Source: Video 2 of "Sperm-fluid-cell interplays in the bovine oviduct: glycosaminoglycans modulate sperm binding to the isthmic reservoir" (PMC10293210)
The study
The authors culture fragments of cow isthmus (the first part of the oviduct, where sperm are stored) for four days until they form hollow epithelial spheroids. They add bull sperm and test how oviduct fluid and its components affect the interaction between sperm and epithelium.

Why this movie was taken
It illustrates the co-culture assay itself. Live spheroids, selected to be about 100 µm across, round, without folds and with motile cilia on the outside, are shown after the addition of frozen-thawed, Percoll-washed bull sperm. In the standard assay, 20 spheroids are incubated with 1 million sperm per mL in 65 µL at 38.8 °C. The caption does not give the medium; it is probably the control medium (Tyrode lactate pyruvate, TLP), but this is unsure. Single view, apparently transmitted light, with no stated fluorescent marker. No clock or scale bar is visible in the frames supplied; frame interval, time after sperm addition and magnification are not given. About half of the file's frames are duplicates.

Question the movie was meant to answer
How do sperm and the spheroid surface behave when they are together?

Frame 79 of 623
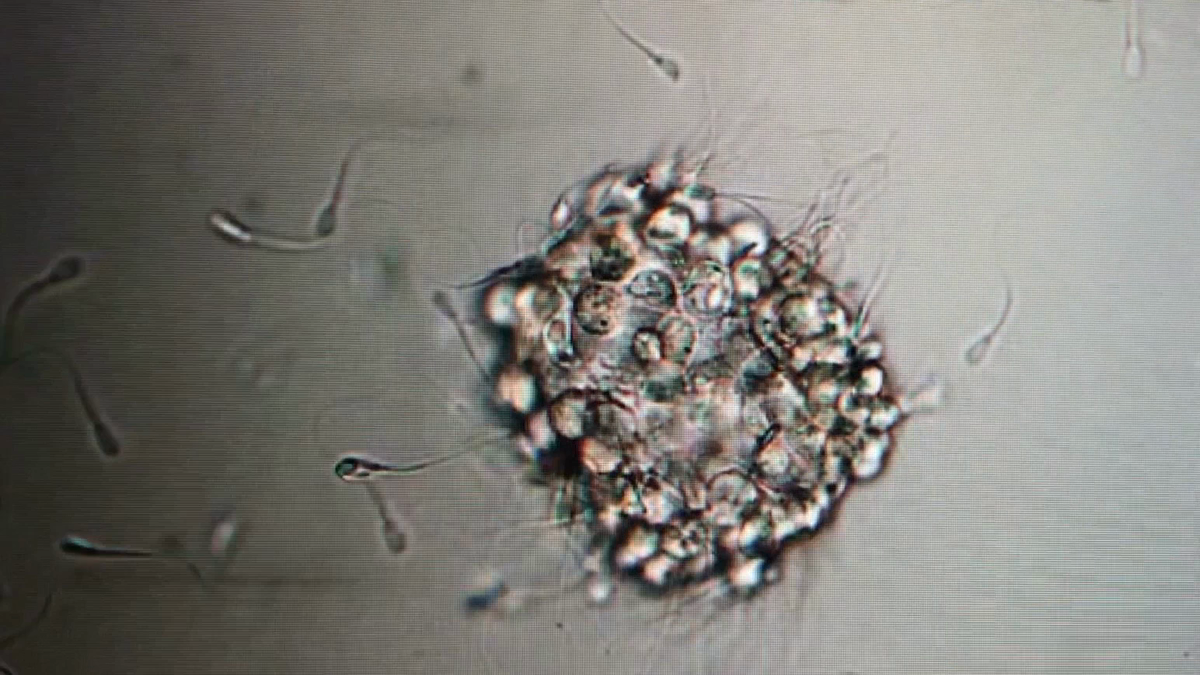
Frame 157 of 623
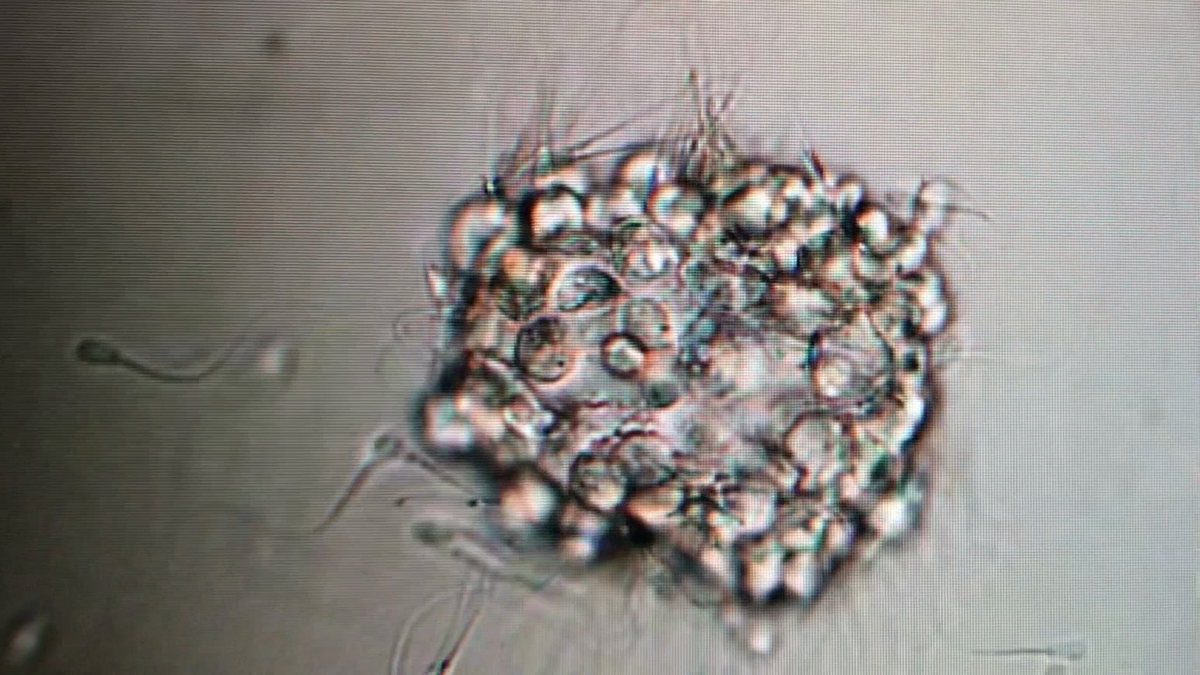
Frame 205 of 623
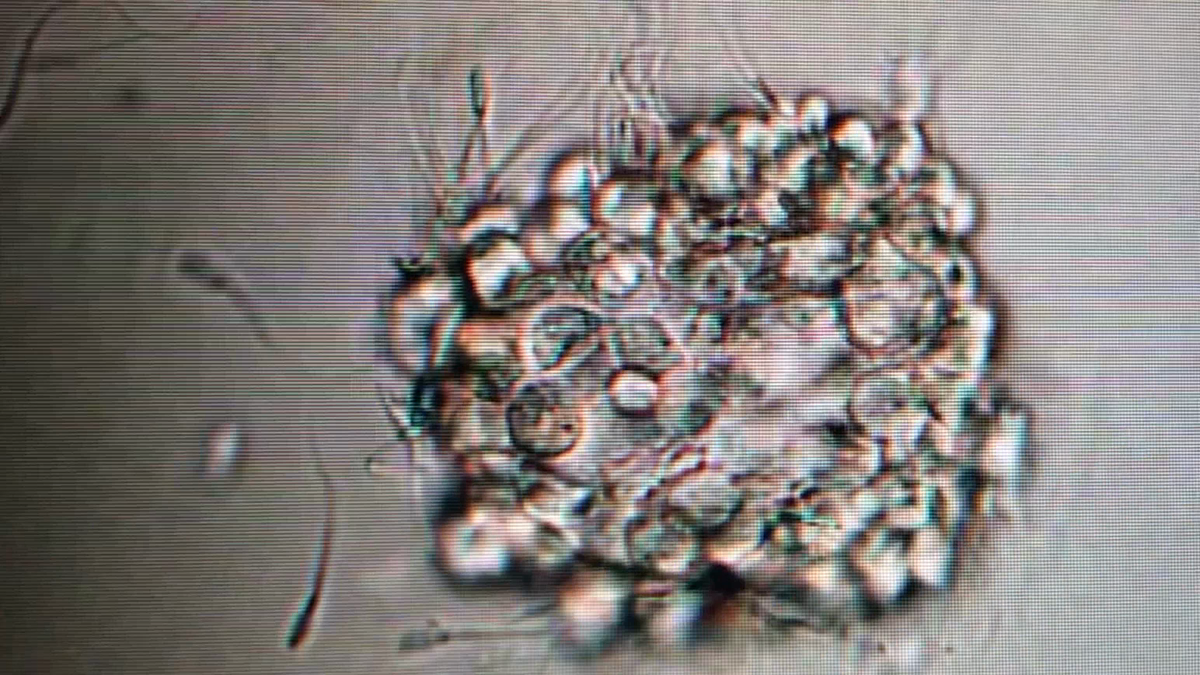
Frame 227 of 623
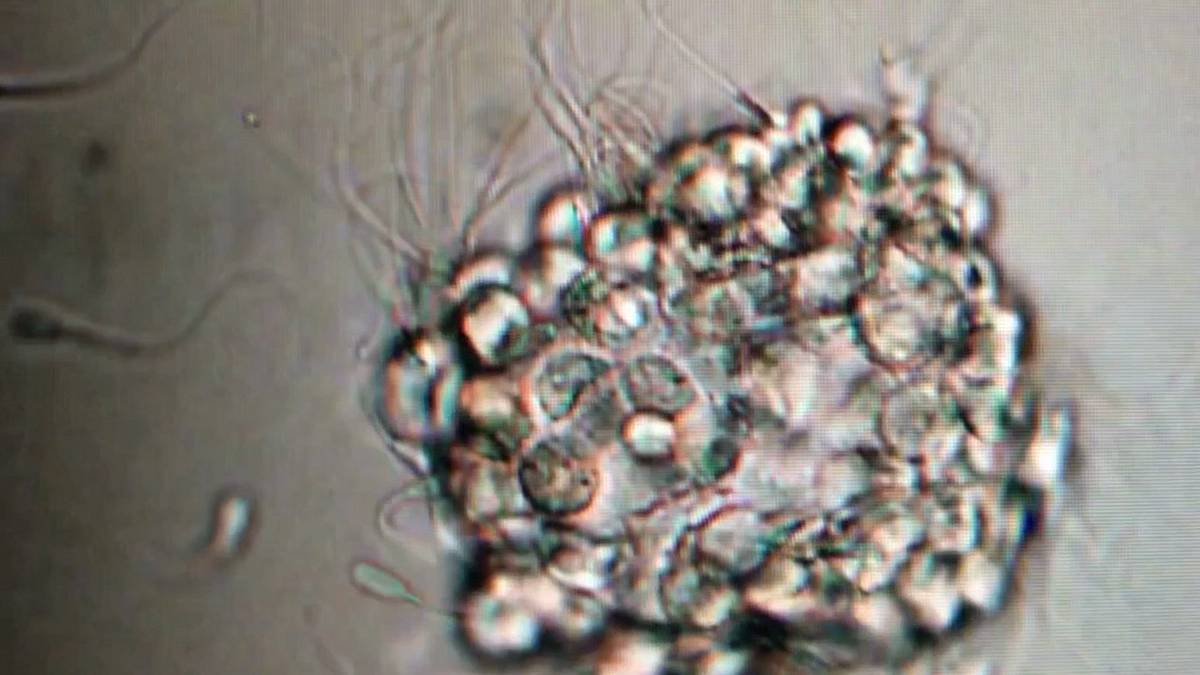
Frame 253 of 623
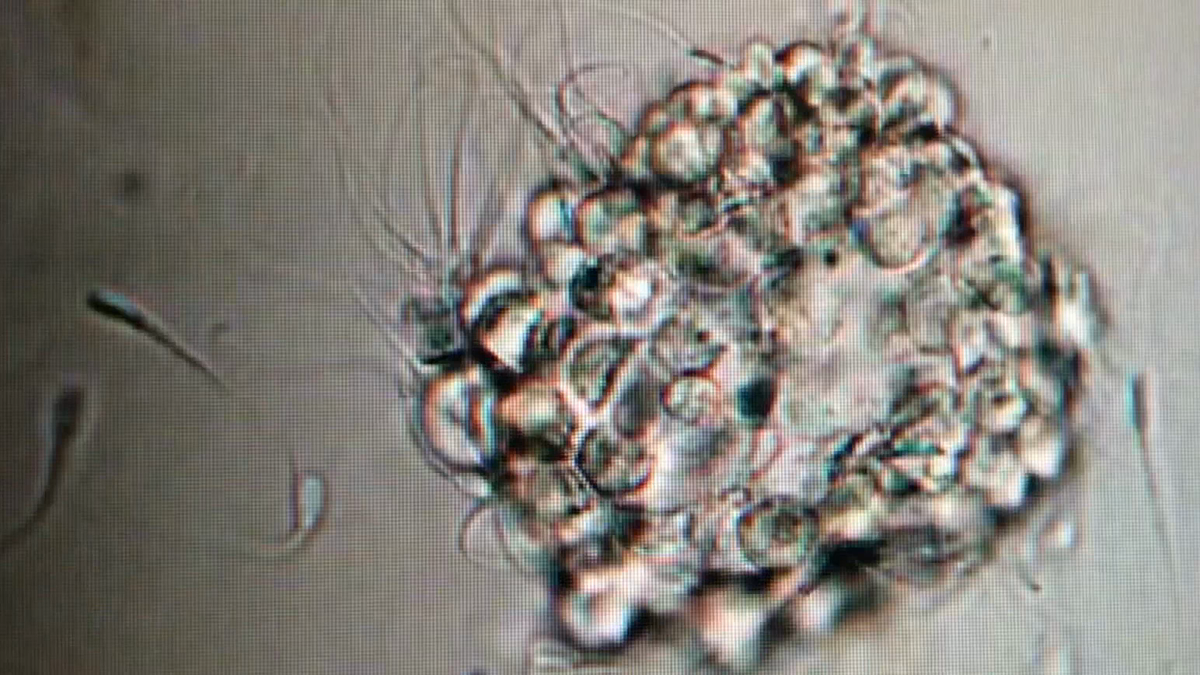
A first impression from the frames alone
Joined sperm held by the tail end at one epithelial site through most of a long rotation. Seen: two or three sperm with heads side by side and facing the medium stay beside the same epithelial cells. They reappear at that site after a spell outside the view and swing to and fro while the ball turns. Known: bull sperm normally bind oviduct epithelium by the head, and thawed sperm can agglutinate head to head. Inference: mucus, cilia or entangled flagella hold the tails. This retention mode is separate from receptor-mediated head binding and could inflate attachment counts. The background does not describe it.

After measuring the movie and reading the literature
Three joined sperm, apparently held by their tails
On one ball of cow oviduct cells, one group of three bull sperm touching at the heads kept its place with the heads pointing away while the ball made about two-thirds of a turn, apparently held by the tails, although what held them cannot be seen.

What was not tested comes first. There is one trio, on one spheroid, in one movie. No 3D view, stain, washing or release experiment shows where or how it is attached, and the only other movie has no sperm.

Bull sperm normally bind isthmus epithelium by the head, leaving the tail free. Here three sperm, touching at the heads, face the medium while their flagella converge on the ball. To ask whether they are held, I registered the spheroid on its own texture. It turns about 256 degrees by frame 601. In spheroid coordinates the heads lie at 147.7 +/- 2.7 degrees in 19 frames (7-157) and 147.0 +/- 4.1 degrees in 23 frames (369-587). In a sheet sampled every eight frames, the trio or its tails appear in 49 of 49 panels where the site is in view. An image-fixed point put through the same mapping sweeps right round, so the measure can fail. Retention is therefore confirmed.

Some measurements fit less well. The radius falls from 365 to 342 px, a 6% change with no settled cause. Frame 255, if it is the same group, lies at 113 degrees and was left out of the averages. The trio is not clearly seen in about frames 169-249 and 261-350, and it rolls, so its shape does not prove identity. A neighbouring head-outward sperm is seen early and late but drifts and is lost in between.

The mechanism is inferred. Heads about 40 um from the presumed anchor make attachment by the distal tails the likeliest reading, about 75%. The blurred base allows cilia, mucus, debris or tangling with a hidden head-bound sperm. Nothing requires a tail receptor.

The suggestion that such sperm inflate counts is not supported: the authors washed three times before counting, and their SEM leaves 0 of 80 control sperm as tail-only, in one replicate. Whether washing would remove this group is untested.

All six figures and Supplementary Figure S1 were opened. Figures 1 and 2 show head-in binding, Figures 3-6 plot densities and S1 is a scheme; none shows this. The nearest known work is head-to-head agglutination of thawed bull sperm, including on glass and, by citation, oviduct cells (PMC7463926). What remains new is one live example with heads out and tails apparently held, a new case of a known kind and of modest interest.

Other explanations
1. Tails tangled with a hidden, ordinarily head-bound sperm. For: base obscured, head-bound tufts elsewhere on the ball. Against: no such sperm seen. About 25%; overlaps with the entanglement reading and cannot be excluded.
2. Different sperm before and after the gap. For: no clear view in about frames 169-249 and 261-350; radius differs by 6%; the group rolls, so arrangement is weak evidence. Against: again three joined heads, same bearing within 1 degree. About 5%.
3. Free group alongside by chance or carried by flow. Against: bearing SD 3-4 degrees over about 244 degrees of travel, 49/49 panels. About 2%.
4. Camera or stage rotation. Against: an out-of-focus spot keeps its image position while the ball turns (by eye). Under 3%.
5. Duplicates, splice, zoom or moire. Zoom and moire are real, but registration has no break. Rejected as the cause.
6. Specific receptor-mediated tail adhesion. Untested; nothing requires it. About 5%.

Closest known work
Nearest: PMC7463926 (opened), thawed bull sperm agglutinate head to head without inducers; agglutinates often attached to glass; it cites earlier reports of agglutinated sperm on oviduct cells. Left as new: one live example in which the joined heads face the medium and the tails appear to be held on isthmus epithelium.
PMC6659645 (opened): sperm head and tail stuck in mucus in inflamed bovine oviduct. Differs: heads stuck too.
PMC11584178 (opened): entangled, mostly inactive sperm masses in mouse oviduct. Differs: species, luminal plug.
PMC7536416 (opened): live bovine binding, by the head to cilia; no tail-only class in passages read.
PMC8544518 (opened): counts bound sperm heads by fluorescence, with no head-out class in passages read. PMC9318521 (opened): loosely attached sperm flushed off.
PMC10293210 (source, opened): head only, or head plus midpiece or flagella.

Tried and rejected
The contrast map after frame 365 was too contaminated by moire and image edges to serve as a count of tethered sperm, so no head-in/head-out ratio is given; its late half is not used as evidence. The first registration ran out of time and was redone in 4-frame steps. Beat frequency was not measured: no time base, duplicated frames. Matching arrangement as a fingerprint of identity was downgraded after the 8-frame sheet showed rolling. Eight searches of open titles and abstracts found no report of tail-only attachment of bull sperm to oviduct cells; this is weak evidence of absence.

